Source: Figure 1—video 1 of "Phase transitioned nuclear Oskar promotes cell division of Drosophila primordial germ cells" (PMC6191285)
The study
The authors examine the physical properties of germ granules, membraneless RNA-protein granules, in Drosophila embryos and in cultured cells, and ask how these relate to germ cell function. Oskar is a core protein of these granules.

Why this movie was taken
It is a fluorescence recovery after photobleaching (FRAP) test on cytoplasmic germ granules. A live early embryo (about nuclear cycles 1 to 5, before nuclei reach the poles) expresses GFP-tagged Oskar (Osk:GFP), shown in grey, which marks the granules of the germ plasm at the posterior end. By the methods, about five images are taken first, then one strong 488 nm laser pulse bleaches a region about 3 µm by 3 µm in the middle of the germ plasm. Laser scanning confocal, room temperature, one image per second. Single panel; the printed clock runs from 0 to 59 s. No scale bar is visible in the frames supplied.

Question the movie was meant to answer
Does Osk:GFP signal in the bleached region change after the pulse, how much and how fast, and how do the granules move meanwhile?

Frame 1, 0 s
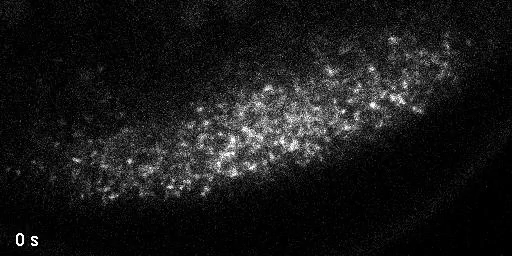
The posterior germ plasm is holding a dense store of germ granules against the embryo's cortex, before any nuclei have arrived to use it. Osk:GFP marks this store as a band of crowded puncta that thins out at both ends and fades toward the embryo's interior. The faint arc beyond the band is probably the vitelline envelope, separated from the germ plasm by a signal-free gap.

From other work, Oskar's short isoform nucleates the granules, recruiting Vasa, Tudor and Aubergine along with mRNAs such as *nanos* and *pgc*. Its long isoform helps anchor the germ plasm at the cortex. When nuclei reach the pole, budding pole cells take up this material and become the germline.

The granules have no membrane, so Oskar could in principle exchange with the surrounding cytoplasm. Bleaching a small patch tests this: mobile Oskar would relight the bleached granules in place, whereas stably bound Oskar would leave them dark. Intact fluorescent granules drifting in could also restore signal, so granule motion must be followed too.

No bleached patch is visible yet, and the middle of the band is among its brightest parts. The haze between puncta may be dispersed Oskar, or small and out-of-focus granules; this frame cannot distinguish them.

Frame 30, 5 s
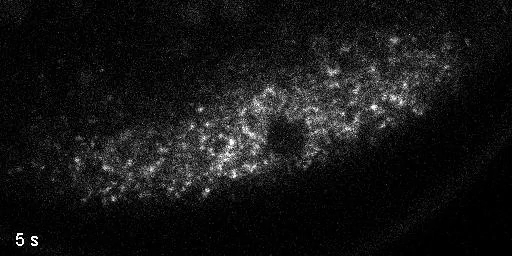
The pulse has switched off GFP on most of the Oskar in one patch of germ plasm, between the 4 s and 5 s images: about four-fifths of the patch's signal is lost. The granules there are probably still present, carrying bleached Oskar.

For the four seconds before the pulse, the granules mostly jittered in place. Several bright clusters near the patch and along the cortical side stay recognisable through to 5 s, so this stretch of germ plasm shows no bulk streaming, probably because of cortical anchoring and crowding. Granules just outside the patch lose only about a tenth of their signal and keep their arrangement, so the pulse did not visibly disrupt them.

The patch is still dark and fairly sharp-edged, and most of its haze has gone along with its puncta. Free protein of Oskar's size would be expected to cross about 3 µm within roughly a second, so the haze is probably mostly slow material, such as small or out-of-focus granules, rather than freely diffusing Oskar. One post-bleach image cannot yet show whether Oskar exchanges more slowly.

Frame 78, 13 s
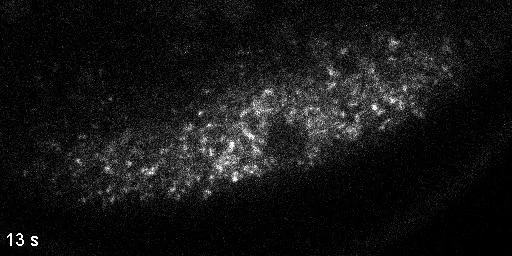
A small share of the Oskar signal has returned to the bleached patch: eight seconds after the pulse, its interior has regained roughly 6–8% of what was lost, yet it is still clearly dark against the surrounding germ plasm. The gain came mostly in the first few seconds and reaches the patch centre, while the borders have not widened and no bright granule has reappeared. Most of the Oskar here is therefore not being replaced within seconds.

The small gain could be a mobile minority of Oskar, small fluorescent granules shifting in from above or below the focal plane, or GFP recovering from reversible bleaching. These cannot be separated here.

The dim pattern left inside the patch matches the granules seen there before the pulse, which indicates that the bleached granules stayed where they were. Neighbouring granules still mostly jitter locally. The elongated cluster beside the patch and several bright clusters further along the band keep their relative positions, while patch and neighbours shift together toward the cortex by only about 0.2 µm. Crowding and cortical anchoring probably limit mixing, so intact granules have not refilled the gap.

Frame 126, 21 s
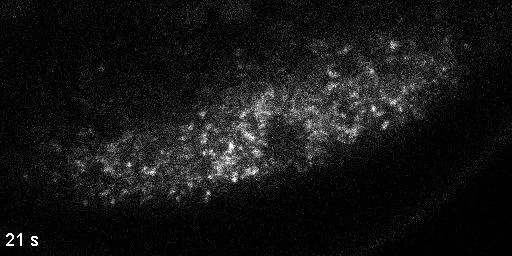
Oskar in the bleached granules is still mostly not being replaced. Sixteen seconds after the pulse, the patch remains clearly dark, with no bright granule in its centre and recognisable edges against the germ plasm on both sides. The small early gain persists but has almost stalled: signal inside has barely changed since 13 s, leaving about 8–11% of the loss regained, the higher figure allowing for slight dimming of the unbleached germ plasm. A quick small step followed by a slow phase would fit a mobile minority beside a stable majority.

Most Oskar is therefore probably held in the granules by long-lived contacts, or the soluble pool is too small to resupply them quickly. Because the pulse covered whole granules, this tests exchange with the surroundings; granules could still be fluid inside without relighting.

Neighbouring granules keep jittering within small territories. The elongated cluster beside the patch and the pair of clusters toward the interior persist throughout, while some puncta brighten or fade, probably by shifting through the focal plane. The whole neighbourhood, patch included, has edged about 0.3 µm toward the cortex. Such motion has not carried bright granules into the gap.

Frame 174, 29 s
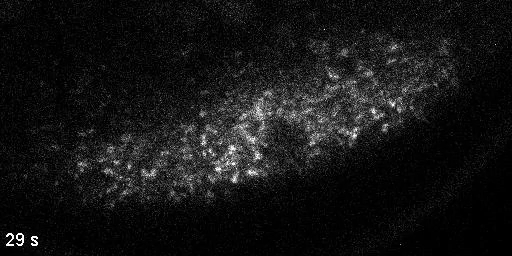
Bleached granules remain dim 24 s after the pulse, so most Oskar in this patch is still not exchanging with an unbleached pool. No bright granule has appeared in the centre. The gain between 21 and 29 s is little larger than the variation between single images, but measured from the pulse the rise is clear: about 10% of the lost signal is back, or up to 17% after allowing for dimming of the unbleached germ plasm. If a large share of Oskar were swapping with a half-time of a few seconds, the patch should be clearly refilling by now. Exchange is therefore slow or limited to a small fraction.

The patch's border looks slightly ragged, especially toward the interior, but it has not widened. Granules there probably jitter across the edge, and none moves recognisably into the centre. The faint rise reaches the centre as well as the rim, which argues against lateral entry as its main source.

Next to the patch, the elongated cluster and its neighbours keep outlining the same small dark space, which may be an organelle or droplet that excludes granules. That this arrangement lasts while the germ plasm shifts about 0.4 µm toward the cortex supports confined local motion rather than mixing.

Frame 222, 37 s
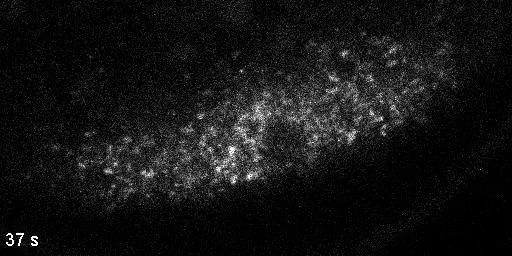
Oskar in the bleached granules is still largely not being replaced 32 s after the pulse. The patch stays darker than the germ plasm on both flanks and no bright granule has appeared in its centre. A slow recovery is nevertheless now measurable: signal in the patch has crept up since 29 s while its flanks dimmed slightly, bringing the return to about 12–22% of the loss, depending on how that dimming is corrected. Exchange of a minority of Oskar, material entering focus from above or below, and reversible GFP bleaching could each contribute.

The patch therefore stands out less, but its borders are not measurably wider. The cluster on the flank opposite the elongated one brightens, then looks more diffuse by 37 s, probably because its granules shift through the focal plane. Such jitter at the edge can change local contrast without any Oskar entering bleached granules.

The elongated cluster still borders its small dark space, and the paired clusters toward the interior keep their arrangement as the germ plasm edges toward the cortex, now about 0.6 µm from its starting place. Confinement thus outlasts half a minute, leaving little delivery of intact granules to the patch centre.

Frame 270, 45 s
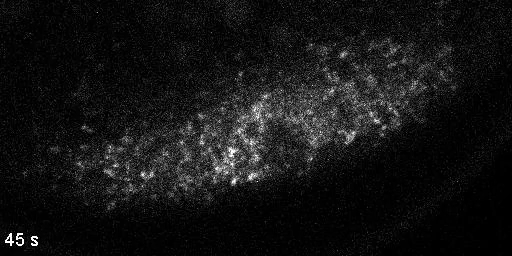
Forty seconds after the pulse, the bleached granules have regained only a minority of their Oskar signal. The patch remains darker than both flanks and no bright granule has appeared at its centre, but about 15–27% of the lost signal has now returned, the range reflecting how dimming of the unbleached germ plasm is corrected.

The patch's persistence also limits how fast whole granules mix. Its side borders are about as sharp as just after the pulse. Taking the bleached region as about 3 µm wide, a rough estimate is that freely wandering granules with an effective diffusion coefficient above about 0.003 µm²/s should have visibly widened them by now. Bleached and fluorescent granules therefore probably stay among their original neighbours, and the faint pattern inside the patch still partly matches the granules present before the pulse.

The granules around the gap support this: the elongated cluster and the ring around its small dark space persist, as do the bright clusters on the cortical side, though individual puncta shift and flicker. They have moved together, with the patch, roughly 0.7 µm toward the cortex since the start. On the opposite flank, the granules remain patchy and make no recognisable advance inward.

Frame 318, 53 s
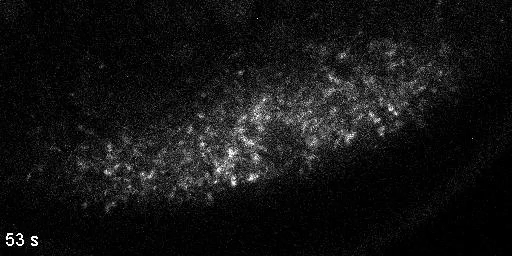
Bleached granules still lack most of their fresh Oskar 48 s after the pulse. The patch remains darker than both flanks, and its faint internal haze rises little, if at all, over these eight seconds. The granules outside keep comparable brightness over this interval, so imaging-induced fading is unlikely to be hiding a large recovery here. Altogether about 15–28% of the lost signal has returned. As a rough illustration, if all the Oskar exchanged at one rate, the half-time would be about 100–200 s. The early step and the slowing now fit better with a small mobile fraction alongside a stable majority.

The ring of granules around the small dark space stays recognisable to about 51 s, then looks less complete on the side facing the patch at 53 s. A few granules have probably shifted or left focus, but one image cannot show that the ring is opening. The bright cortical-side clusters keep their arrangement, so local rearrangement still has not become mixing across the gap.

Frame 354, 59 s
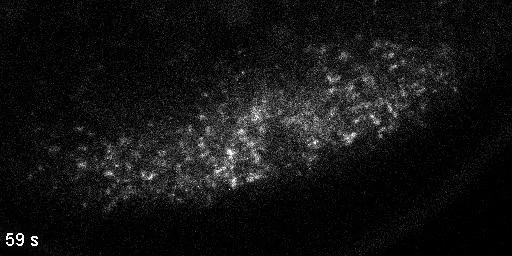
The bleached granules end the recording, 54 s after the pulse, with most of their Oskar still not replaced. The patch remains darker than both flanks, with no bright granule at its centre. Recovery is partial, about 15–27% of the signal lost, and signal in the patch shows no further rise over the last ten seconds. The faint granular pattern inside has grown stronger since just after the pulse and still partly matches the original granules, so some of the returned Oskar is probably in them.

Granules along the patch's interior border stay there from 54 to 58 s, and a cluster on the flank opposite the elongated one sharpens at 59 s without advancing inward. The ring around the small dark space is recognisable again at 54–55 s, so its gap at 53 s was not a lasting opening; its outline is less distinct by 59 s.

Together, slow, limited Oskar exchange and confined granules suggest a durable scaffold, probably helping retain germ plasm at the pole until nuclei arrive. Oskar's stability does not show that Vasa or the mRNAs are equally immobile, nor does it alone establish that the granules are solid.

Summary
Oskar scaffolds membraneless germ granules, which the posterior cortex holds until nuclei arrive to form the germline. At 0 s the granules, marked by Osk:GFP, form a dense cortical band. Between 4 and 5 s the laser pulse removes about four-fifths of the signal in one patch. A dim pattern left there matches the granules seen before the pulse, so the bleached granules stayed in place. A small gain comes by 13 s, then a slow rise that levels off after about 50 s. Throughout, the patch stays darker than its flanks and no bright granule appears in its centre.

Most Oskar therefore does not exchange within 54 s, probably because long-lived contacts hold it or the soluble pool is small. Neighbouring granules jitter and flicker, yet many clusters keep their neighbours. Clusters and patch drift together toward the cortical side, about 0.7 µm beside the patch. The germ plasm thus behaves as a crowded, probably anchored store with little internal mixing.

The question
Osk:GFP drops sharply at the pulse and recovers only partly: about 6–8% of the loss by 13 s, 10–17% by 29 s and 15–27% by 45–59 s. The lower figures are uncorrected; the higher allow for dimming of the unbleached germ plasm, which loses roughly 10–25% between 5 and 59 s. Recovery does not reach a half-way point relative to the starting signal. The rise reaches the centre and the side borders stay about as sharp, so sideways entry of granules is not its main source. Exchange of a minority of Oskar, material entering focus from above or below, and reversible GFP bleaching could all contribute.

Granules mostly jitter locally, with slow shared drift and no recognisable entry into the patch centre. With the drift removed, the flanking granule pattern changes gradually but remains clearly recognisable at the end. The movie answers clearly against large, rapid recovery, but one patch cannot give a firm mobile fraction or test exchange inside granules.

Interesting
1. Most haze between granules goes dark with them and does not promptly return. Much of it may be small or out-of-focus granules rather than free Oskar; if the tag reports long Oskar too, endosomes could add, since long Oskar sits on them in oocytes (PMC8064586). Moderately sure; super-resolution imaging, isoform-specific tags or fluorescence correlation spectroscopy could separate these pools.

2. The germ plasm drifts toward the probable vitelline envelope, which stays put to within about 0.1 µm, so simple stage drift is unlikely. The drift is uneven, about 0.4 µm at one end of the band and 0.8 µm at the other. The embryo may have shifted within its envelope, or cytoplasm may be flowing; in cycles 4–6, cortical contractions drive flow toward the poles (PMC10645513). Sure of the shift, unsure of its cause; tracking granules with yolk and membrane, with and without myosin inhibition, would test this.

3. Granules outline a small dark space beside the patch, recognisable for much of the recording. An organelle, yolk granule or lipid droplet could exclude them and help confine neighbours, though chance packing remains possible. Low confidence in its identity; co-imaging with lipid, yolk, mitochondrial or ER markers in three dimensions would show what occupies it.

